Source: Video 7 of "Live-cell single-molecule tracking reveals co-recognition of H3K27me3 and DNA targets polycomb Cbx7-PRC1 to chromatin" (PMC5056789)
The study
The authors track single molecules of the five Polycomb Cbx proteins (Cbx2, 4, 6, 7 and 8) in living mouse embryonic stem (mES) cells, to study how these proteins associate with chromatin.

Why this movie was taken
It is one of a set, one movie per Cbx protein, recorded in wild-type (PGK12.1) mES cells to measure how the molecules move. The cells stably carry HaloTag-Cbx8, expressed at basal level without doxycycline. HaloTag is labelled with the dye JF549 at low concentration so that individual molecules can be seen as spots; the green is a display colour for this dye. There is no separate DNA or chromatin marker. Single panel, inclined (HILO) illumination, live at 37°C, a 2D view of 3D motion. Exposure is 30 ms with no dark interval; 500 frames, with the printed clock running from 0 to 14970 ms. Scale bar 2 µm. The dye can bleach during imaging.

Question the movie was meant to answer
How do individual HaloTag-Cbx8 molecules move in wild-type cells, and do they differ from one another in mobility?

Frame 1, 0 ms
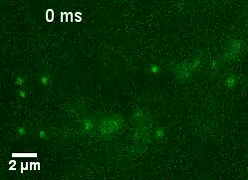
HaloTag-Cbx8 is a chromatin-reading subunit of canonical PRC1, a Polycomb complex that keeps developmental genes repressed. From other work, its chromodomain can recognise H3K27me3, the mark laid down by PRC2, while its C-terminal Cbox joins it to Ring1b and the rest of PRC1. In the nucleus such a protein should alternate between diffusing in search of sites, touching chromatin briefly, and staying bound for longer. The movie probes how Cbx8 molecules divide among these states. Only a sparse fraction carries JF549, so each compact spot is probably one molecule.

At this instant, roughly eight molecules are sharp enough to pick out, several of them within a few micrometres of each other in what may be one nucleus, though no DNA marker confirms this. A freely diffusing protein at a few µm²/s would travel about half a micrometre in 30 ms and smear, so the compact spots are candidates for chromatin-bound or slow Cbx8. The broader patches could be fast molecules, molecules out of focus, or background such as autofluorescence or unbound dye; the wider, ring-like spot is probably defocused. One exposure cannot establish binding: that depends on which spots hold position in the coming frames.

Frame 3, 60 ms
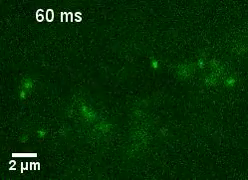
HaloTag-Cbx8 molecules are already separating by mobility. Two in the crowded group, and the previously ring-like one far from it, stay within about 0.1 µm over three exposures, as expected for Cbx8 held on chromatin. Sixty milliseconds still cannot distinguish stable binding from a brief contact. The ring-like molecule sharpens without moving sideways, which supports the earlier defocus reading.

Between these fixed molecules, others wander. One in the group steps roughly half a micrometre, then a little less, ending beside a stationary neighbour, probably by chance. Another drifts about 0.3 µm per exposure while dimming. The bright isolated molecule barely shifts at first, then moves nearly 0.4 µm, perhaps a release or a slow diffuser's uneven steps. A third group member fades almost immediately; leaving the focal plane, speeding up or bleaching would all look alike. The broad central patches reshape every exposure, probably from fast or overlapping molecules, so not all of that signal is static background.

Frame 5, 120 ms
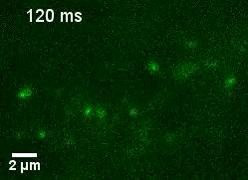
Chromatin now appears to hold several HaloTag-Cbx8 molecules through five exposures: one fixed molecule in the crowded group and the once ring-like one stay within roughly 0.1 µm, near localisation error, while the group's second fixed molecule shifts by about 0.3 µm and partly back, as if more loosely tethered. At 120 ms this still fits either stable binding or transient contact.

The wandering molecule beside the first anchor steps away by about 0.7 µm, then reappears almost touching it, so unless its identity has switched it is exploring freely rather than binding with its neighbour. The isolated bright molecule now makes only 0.1–0.2 µm steps, which weakens a clean release and favours slow or confined motion.

In the central region, a smeared signal sharpens into a compact spot that persists for two exposures, and a second appears next to it. These could be Cbx8 molecules being captured by chromatin, or molecules entering focus. Another molecule, compact at first, shifts nearly half a micrometre and is then lost, through faster diffusion, focal exit or bleaching.

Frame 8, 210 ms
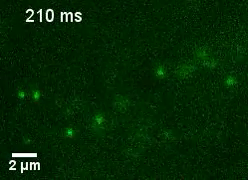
HaloTag-Cbx8 now splits more clearly into held and mobile molecules. One anchor in the crowded group and the once ring-like molecule keep their positions to 210 ms, so chromatin binding is the likeliest explanation, though their residence times remain open. The wanderer beside that anchor steps about 0.8, 0.6 and 0.3 µm and ends over 1 µm away, so the earlier closeness was chance rather than a shared complex.

The group's other apparent anchor behaves differently: it jumps about half a micrometre, then is lost from its place. It probably released from chromatin, which suggests a brief contact, and then diffused, defocused or bleached.

In the central region, the sharpened molecule moves about 0.7 µm in each of the next two exposures, which argues against the stable capture I suggested; after that, crowding makes its identity uncertain. The isolated molecule drifts about 0.7 µm overall, favouring slow diffusion over tight confinement. A broad patch beyond it stays put, fitting defocused bound protein or background.

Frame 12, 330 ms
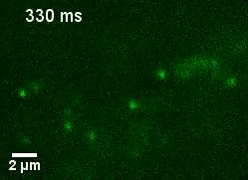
Chromatin still appears to hold some HaloTag-Cbx8 molecules while others keep searching. The remaining anchor in the crowded group stays within about 0.1 µm through 330 ms, outlasting its lost partner, which suggests differing residence times. The two compact molecules flanking the broad signal shift by 0.2 µm at most, so they are also probably bound or tightly confined.

The wanderer takes two steps of about 0.4 µm, then spreads and dims while moving less. That favours drifting out of focus over bleaching, which would extinguish it abruptly. Another compact molecule creeps about 0.5 µm in short steps, probably through slow diffusion or brief, repeated contacts.

Nearby, two mobile molecules probably pass within about 0.6 µm of each other, then blur; the compact spot left afterwards cannot be assigned to either. A new sharp molecule appears beside a diffuse patch, either slowing down or entering focus. The flanked broad signal reshapes repeatedly into an elongated band, so static background alone cannot explain it; moving Cbx8 probably contributes.

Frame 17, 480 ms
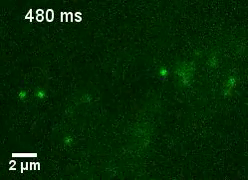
Chromatin probably captures a HaloTag-Cbx8 molecule here. Beside a compact molecule that never moves, a dim, spread one steps about 0.5 then 0.3 µm, then brightens, sharpens and holds within about 0.1 µm from 390 to 480 ms. Focal drift could explain the sharpening alone, but not the end of lateral motion. If this is the wanderer, it has returned to focus, and dye loss is excluded. The two neighbours stay about 1.5 µm apart, so they occupy separate sites.

Other Cbx8 molecules change the opposite way. One holds for three exposures, then vanishes from its place; a blurred signal about 1 µm away precedes a compact spot, perhaps the same molecule released and recaptured, though another mobile molecule passes nearby. A third takes lengthening steps of 0.3 to 0.6 µm while fading, which suggests mobility and defocus rather than abrupt bleaching.

The two molecules flanking the broad signal remain held, while that signal breaks into shifting patches, supporting a moving contribution.

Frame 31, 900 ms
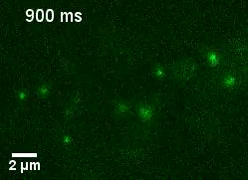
Chromatin still appears to hold at least three HaloTag-Cbx8 molecules, while others search around them: the long-lived anchor, the lone molecule below its group and the farther flanking molecule stay within about 0.15 µm for all 420 ms. Such persistence favours binding over chance slowness.

The apparently captured neighbour of the anchor loosens, creeping roughly 0.4 µm and broadening, so weak, repeated contacts or slow diffusion fit better than stable capture. The nearer flanking molecule also holds until 750 ms, then shifts 0.3–0.4 µm, probably from looser tethering or brief release.

Others are mobile. One comes within about 1 µm of the lone bound molecule, moves away again and is lost. About 2 µm from the farther flanking molecule, two faint spots give way to one bright, compact newcomer by 810 ms. Centrally, a smear becomes a compact spot by 780–840 ms, but 60 ms later the bright signal lies about 1.3 µm away. That suggests a pause followed by diffusion, although a dim molecule nearby could have swapped identity with it.

The broad signal keeps its place but loses about half its intensity by 840 ms and then levels off, as if one of a few defocused molecules had bleached or left focus.

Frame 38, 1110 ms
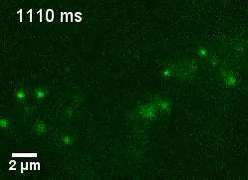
Chromatin keeps its hold on the crowded group's anchor, on the lone HaloTag-Cbx8 molecule below it and on the farther flanking, once ring-like molecule. All three stay within about 0.2 µm, so the anchor and the flanking molecule have now apparently stayed for over 1.1 s, well beyond a fleeting collision. The anchor's neighbour shifts about 0.3 µm, then sharpens and stays nearly as still from 960 ms, consistent with rebinding or retethering after its looser phase.

The farther cluster's bright newcomer is different: it creeps about 0.8 µm in 210 ms, away from a dim companion that keeps its place, so it is probably diffusing slowly or making repeated brief contacts while the dim one is held. The nearer flanking molecule also creeps about 0.5 µm, faster than most chromatin sites would, so the same reading applies.

Others search faster. One appears below the central patch, steps about 0.8 µm and is lost. Within that patch, a compact spot emerges at 1050 ms and nearly stops, a possible capture, though crowding hides its origin.

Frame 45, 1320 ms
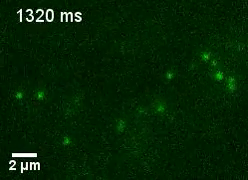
Chromatin keeps hold of the crowded group's anchor, its neighbour and the lone HaloTag-Cbx8 molecule. All three stay within about 0.15 µm, so the neighbour's retethering has now lasted roughly 360 ms. Two other molecules near the group disappear almost at once, through bleaching, focal exit or faster diffusion. The farther flanking molecule also keeps its place, past 1.3 s, although its signal lengthens by about 0.4 µm, as if a second molecule overlaps it.

The farther cluster's creeping molecule stops advancing: after one 0.3–0.4 µm shift it jitters within about 0.35 µm, as if confined, while its dim companion holds still. A new arrival overlaps that companion at 1290 ms; one exposure later a bright compact spot lies about 1 µm away, perhaps the same molecule passing without capture at the dim site. The nearer flanking molecule holds to 1200 ms, then drifts about 0.2 µm, fitting loose or repeated contacts.

Centrally, the possible capture fails: its spot gives way to shifting signals and blurs by 1170 ms. The flanked broad signal, steady until 1230 ms, vanishes within two exposures, so bleaching or focal exit has probably removed its last contributor.

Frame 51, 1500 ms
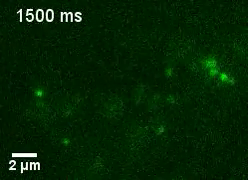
Chromatin keeps its hold on the lone HaloTag-Cbx8 molecule and one member of the anchor pair, both within about 0.2 µm through 1500 ms. The pair's outer member, the long-held anchor, is compact at 1320 ms and gone 30 ms later. One-step dye bleaching fits best, but release followed by fast diffusion would look alike, so this loss cannot be read as the end of its binding.

The farther cluster shows a probable capture. Its bright arrival shifts by up to 0.3 µm per exposure, then stops by 1440 ms and stays within 0.1 µm. Beside it, the once ring-like flanking signal resolves into two: one part moves off and is gone by 1470 ms, while a dimmer part stays, so which of them had been held is uncertain. The cluster's creeping molecule shifts about 0.5 µm and broadens over the dim companion, hiding it.

The nearer flanking molecule holds until 1380 ms, then dims almost in place and partly returns by 1500 ms, about 0.3 µm away. If it is the same molecule, focal drift explains this better than bleaching.

Centrally, Cbx8 searches freely: one molecule steps about 1.0, 0.5 and 0.8 µm, then blurs. Two others apparently converge and part by 1440 ms, with their identities lost.

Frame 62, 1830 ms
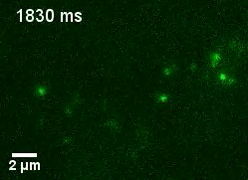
Chromatin keeps its hold on the newly captured, bright HaloTag-Cbx8 molecule in the farther cluster, which stays within about 0.1 µm throughout these 330 ms. Beside it, about 0.5 µm away, the dim remnant of the once ring-like signal persists. The nearer flanking molecule also holds, within about 0.25 µm. The remaining member of the anchor pair drifts roughly 0.3 µm, probably through slow chromatin motion or loose tethering. The lone molecule stays put but dims unevenly after 1710 ms, which suggests axial movement or dye flicker rather than one-step bleaching or release.

Elsewhere, contacts look shorter. A newcomer about 2 µm below the anchor sharpens and holds from 1620 to 1740 ms, then is gone by 1770 ms; brief binding followed by release fits, but bleaching cannot be excluded. Another, bright by 1680 ms, shifts back and forth by 0.4–0.5 µm without going farther, suggesting confined or repeatedly interrupted diffusion. A dim neighbour travels about 1.1 µm in uneven steps and fades. Within the cluster, a broad signal condenses into one compact spot, probably as overlapping molecules separate or one disappears.

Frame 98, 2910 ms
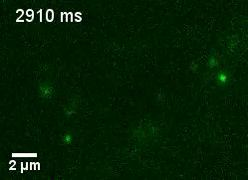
Chromatin keeps a firm hold on the bright HaloTag-Cbx8 molecule in the farther cluster, which stays within about 0.1–0.2 µm for another 1.08 s. Its dim neighbour at the once ring-like site brightens near 2190 ms and is gone by 2550 ms, through bleaching, release or focal exit. The elongated signal nearby shrinks to a dim spot that then stays put, as if one of two overlapping molecules was lost and the held one remained.

The lone molecule regains its brightness within one exposure, at its old place, and stays in view throughout, shifting only 0.2–0.3 µm. That supports dye flicker or axial movement rather than bleaching or release.

Between the groups, two compact molecules are lost. One dims by 2190 ms and is gone by 2250 ms. The other is bright at 2010 ms and gone one exposure later, so bleaching or abrupt release fits; a faint spot seen afterwards about 0.7 µm away may be a different molecule. The bright molecule in the lone molecule's group gives way, also within one exposure, to a broad, shifting patch about 2 µm wide, consistent with release out of focus, or with bleaching above a defocused neighbour.

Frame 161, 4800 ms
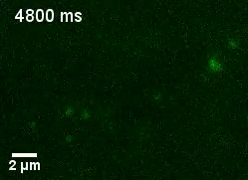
Chromatin probably holds several HaloTag-Cbx8 molecules on the scale of seconds. The lowest molecule of the crowded group stays within about 0.2 µm, unbroken to 4290 ms; it then vanishes, reappears at the same place from 4500 ms and dims again, as expected from dye flicker or axial movement at a held site. A signal above it, faint but fixed since the first second, sharpens by 3240 ms. Another spot appears in one exposure at 3540 ms about 1.3 µm beside it and keeps its place to 4800 ms. A dim spot between the groups also persists, probably bound Cbx8 slightly out of focus.

In the farther cluster, the bright, long-held molecule disappears between one exposure and the next, just after 2910 ms, so one-step bleaching fits well, though release would look alike. The dim spot nearby outlasts it. Broad bright signals overlie that spot at 3840 and 4800 ms, yet it reappears compact at 4170 and 4500 ms, as if mobile Cbx8 molecules visit while one stays anchored. Toward the periphery, signals shift by 0.3–0.8 µm, suggesting mobile molecules or turnover.

The diffuse central patch fades by 4500 ms.

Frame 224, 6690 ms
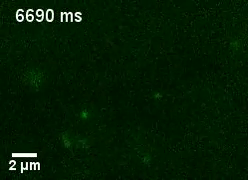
Chromatin probably keeps hold of two neighbouring HaloTag-Cbx8 molecules in the crowded group for seconds. They keep their places, about 1.3 µm apart, until 6510 ms; then one is lost within a single exposure while the other stays sharp. The lost one had occupied its site, faintly at first, for over 6 s. Its loss could be bleaching or release, so that stay is only a minimum estimate, and it assumes one molecule throughout. The molecule between the groups also holds within about 0.2 µm and sharpens, supporting the reading of bound Cbx8 near the edge of focus.

The group's lowest site keeps flickering: dim and intermittent to about 5900 ms, nearly dark by 6060 ms, briefly compact again up to 6390 ms, then replaced by a broader signal. Dye flicker or axial movement fits, but so does another Cbx8 reaching the same site.

In the farther cluster, the broad signal condenses to a compact spot at the anchored molecule's place, which is lost in one exposure after 5400 ms. Elsewhere, spots appear in only single samples, suggesting mobile Cbx8 or brief contacts. A broad patch from 6060 ms moves little and fades, perhaps from defocused, locally confined molecules.

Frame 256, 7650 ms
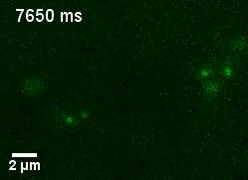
Chromatin probably keeps its hold on the crowded group's remaining long-lived HaloTag-Cbx8 molecule, which stays within about 0.1 µm for another 960 ms and dims toward the end. If this is one molecule throughout, its stay now exceeds 4 s. The molecule between the groups is gone by 7020 ms, through bleaching, release or focal exit.

Other Cbx8 molecules search around the anchor, where compact spots 0.7–1.4 µm from it change place from 7320 ms, as expected for mobile molecules or brief contacts. The lowest molecule's site empties by 6750 ms, when a compact molecule lies about 1 µm away and then moves on; it might be that molecule released, or simply another one.

The broad patch sharpens by 7320 ms and spreads again, shifting by only about 0.6 µm overall, which supports slow, confined Cbx8 moving through focus.

The farther cluster, nearly dark until 7320 ms, refills. One bright molecule holds within about 0.25 µm from 7470 ms. A fainter one brightens while shifting by about 0.5 µm, so it is probably entering focus while still diffusing or loosely tethered.

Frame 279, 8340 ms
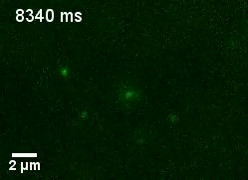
Chromatin probably keeps its hold on the crowded group's long-lived HaloTag-Cbx8 molecule, which stays within about 0.1 µm and extends its apparent stay by roughly 0.7 s. It is hard to separate from surrounding signal at 7890 ms, then visible again, dim, sharp and faintly ring-like in turn. Dye flicker or small axial movements of the locus explain that better than repeated unbinding, though another Cbx8 reusing the site remains possible.

Around it, Cbx8 searches: one neighbour shifts about 0.6 µm by 7770 ms, two bright spots flank the site by 7890 ms, and both have blurred or gone by 7980 ms. Above, a compact newcomer creeps 0.2–0.8 µm between samples, favouring slow diffusion or repeated contacts over stable capture.

The farther cluster empties by 8220 ms. Its rightmost molecule shifts about 1.2 µm, pauses, then gives way to a diffuse signal, as expected for release or defocus, although the others may have bleached.

Centrally, a diffuse signal sharpens almost in place by 8340 ms, so Cbx8 is either entering focus or slowing on chromatin.

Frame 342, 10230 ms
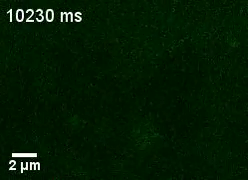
The longest-visible HaloTag-Cbx8 molecule is lost: the crowded group's anchor fades out within two exposures of 8400 ms, through bleaching, release or focal exit, leaving its apparent stay of nearly 5 s a minimum. A dim signal about 0.9 µm away then keeps its place from 9600 to 10230 ms, more likely another molecule at a neighbouring site than the same one moved. The compact molecule above the anchor, which had been creeping, now stays within about 0.1 µm until 8760 ms and then vanishes in one exposure, so chromatin probably held it for roughly 0.4 s.

The central molecule spreads into a wide disc with faint concentric rings, the look of a molecule well out of focus. The disc stays centred on one spot for almost a second and fades by about 9300 ms, so this Cbx8 is probably held, or tightly confined, above or below the focal plane. Two bright molecules appear nearby at 8640 ms, but only one spot, about 0.8 µm from the brighter, remains at 8970 ms, suggesting mobility or turnover.

A faint peripheral signal holds within about 0.2 µm throughout, consistent with bound Cbx8 or static background. The final darkness probably reflects accumulating dye bleaching, not mass release.

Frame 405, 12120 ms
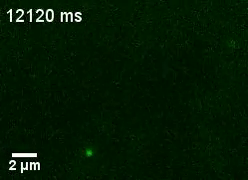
Only a few labelled HaloTag-Cbx8 molecules remain to report on chromatin, and most creep rather than bind. A faintly ring-like molecule, probably slightly defocused, covers about 1 µm between 10410 and 10830 ms in steps near 0.2 µm and is then lost. A central one covers about 1.4 µm from 10890 to 11220 ms in steps near 0.3 µm, and another about 0.8 µm by 11340 ms. Such steps are too short for free diffusion and too long for a chromatin site, so slow diffusion or repeated short contacts fit best. The dim signal near the old anchor site is gone by 10560 ms.

A bright molecule then gives a good case of capture: near 11700 ms it steps by up to 0.5 µm per exposure, but from 11880 to 12120 ms it stays compact and within about 0.1 µm. Its speed dropped while it stayed in focus, which favours chromatin binding over a focal effect.

The faint peripheral signal stays within about 0.2 µm for another 1.9 s. Surviving while others are lost makes static background more plausible, without excluding bound Cbx8.

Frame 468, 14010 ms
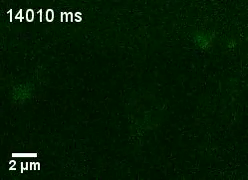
Chromatin keeps the captured HaloTag-Cbx8 molecule near one place, with one excursion of about 0.5 µm and a return, until it disappears after 12330 ms; loose tethering or rapid rebinding fits. The bright molecule at 12420 ms, about 5 µm away, is almost certainly another.

A second capture and possible release follow on the far side. A molecule steps 0.3–0.5 µm from 12450 ms, stays within about 0.1 µm from 12660 to 12900 ms, then moves about 0.5 µm while fading by 12990 ms. Release explains that order better than bleaching, though defocus may contribute.

The best-followed newcomer, at the edge of the old crowded group's side, covers about 1.1 µm from 13080 to 13680 ms in steps near 0.2 µm, slows to a jitter of about 0.3 µm after 13440 ms, and broadens from about 13830 ms. Slow diffusion or interrupted contacts followed by defocus fit better than stable binding. A compact spot on the far side likewise spreads into a broad patch by 13680 ms and drifts about 0.6 µm.

Newcomers probably enter the illuminated plane or recover from dye dark states, so a sparse field does not mean few labelled molecules are left. The faint peripheral signal stays fixed, further favouring static background.

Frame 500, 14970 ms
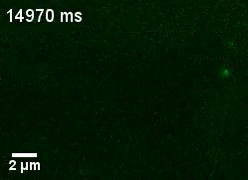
Chromatin probably holds one HaloTag-Cbx8 molecule briefly before the movie ends. A compact spot appears between one exposure and the next at 14490 ms, already immobile, stays within about 0.1 µm for 14 consecutive exposures to 14880 ms, and is gone by 14910 ms. Its arrival was not seen, so it may have dropped into focus, bound from fast diffusion or recovered from a dark state; bleaching, release or focal exit could end the stay.

Other Cbx8 keeps moving. The broad patch farthest from the faint peripheral signal creeps about 1.5 µm, mostly in one direction, and is lost by 14880 ms, so slow diffusion of a defocused molecule, or successive molecules, fits better than binding. The broad patch nearer that signal shifts back and forth by roughly 0.5 µm and is gone by 14700 ms, suggesting confinement. A molecule below the peripheral signal brightens nearly in place at the end, entering focus or slowing on chromatin.

Across the movie, Cbx8 molecules clearly differ in mobility: some hold for seconds, others pause briefly or wander, although dye loss and identity swaps prevent precise residence times.

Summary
Cbx8 is a chromatin-reading subunit of canonical PRC1. From other work, its chromodomain contacts both H3K27me3 and DNA, with only weak affinity for the mark alone (PMC6411926), and its Cbox joins it to Ring1b. Here single HaloTag-Cbx8 molecules appear to alternate between searching and holding. One anchor in the crowded group stays within about 0.3 µm from 0 to 1320 ms, as expected for chromatin binding, and the once ring-like molecule keeps its place at least as long, while a nearby wanderer takes steps of 0.3–0.8 µm. A molecule beside the anchor stops by 390 ms, loosens by 900 ms, holds again from 960 ms and is lost after 1830 ms, so binding is not all-or-none. Several sites stay occupied for seconds: a lone molecule from 450 to 4290 ms, a bright one in the farther cluster from 1440 to 2910 ms, another in the crowded group from 3540 to 8400 ms, and a fainter one there until 6510 ms. Rapid replacement at one site cannot be excluded. Fewer molecules remain visible later, probably through dye bleaching, yet newcomers still arrive, and some stop: one from 11880 ms, one from 12660 to 12900 ms, and one seen fixed from 14490 to 14880 ms.

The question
The movie answers this partly. Cbx8 molecules do differ in mobility. Fixed molecules share the field with ones stepping 0.3–0.8 µm per exposure, while others creep 0.2–0.3 µm per exposure and cover about 1 µm in a third of a second. Some holds last seconds, others 100–400 ms. Individual molecules also switch state: the farther cluster's bright molecule slows and then holds from 1440 ms, and a late one steps, holds and moves again between 12450 and 12990 ms. The movie does not give bound fractions, diffusion coefficients or residence times: fast molecules blur, identities swap, and bleaching, focal exit and release look alike. Several long holds end within a single exposure, as bleaching would, so they are minimum stays; in other single-molecule work on PRC1 in mouse ES cells, dyes also bleached within seconds at fast imaging rates (PMC7873255). Without a chromatin marker, binding is inferred from immobility. In the companion movies, chromatin-built H2A holds for similar seconds, but the free tag also gives two long-lived fixed spots, so immobility alone is not proof.

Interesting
1. The farther cluster is repeatedly occupied: populated at 1830 ms, nearly dark by 7020 ms, refilled by 7650 ms. A spot at 14970 ms lies within about 0.3 µm of one at 7650 ms. It might be a Polycomb-rich domain reused by successive molecules. Confidence is low, since chance or nuclear geometry could do this. Map many tracks against labelled Ring1b or H3K27me3.

2. The anchor's neighbour stops, loosens and holds again between 390 and 1320 ms. This could reflect graded contacts through different Cbx8 domains, or local chromatin motion. Confidence is moderate for the mobility change, low for its cause. Track chromodomain and Cbox mutants alongside a labelled locus.

3. Some broad patches are probably held molecules out of focus rather than a slow mobile pool. One disc with concentric rings stays centred on one spot from about 8220 to 9300 ms, and the early flanked broad signal keeps its place until it vanishes within two exposures near 1260 ms. Others do drift, so confined slow Cbx8 remains possible. Confidence is moderate for the fixed ones. Three-dimensional tracking, with free HaloTag as a control, would separate these.

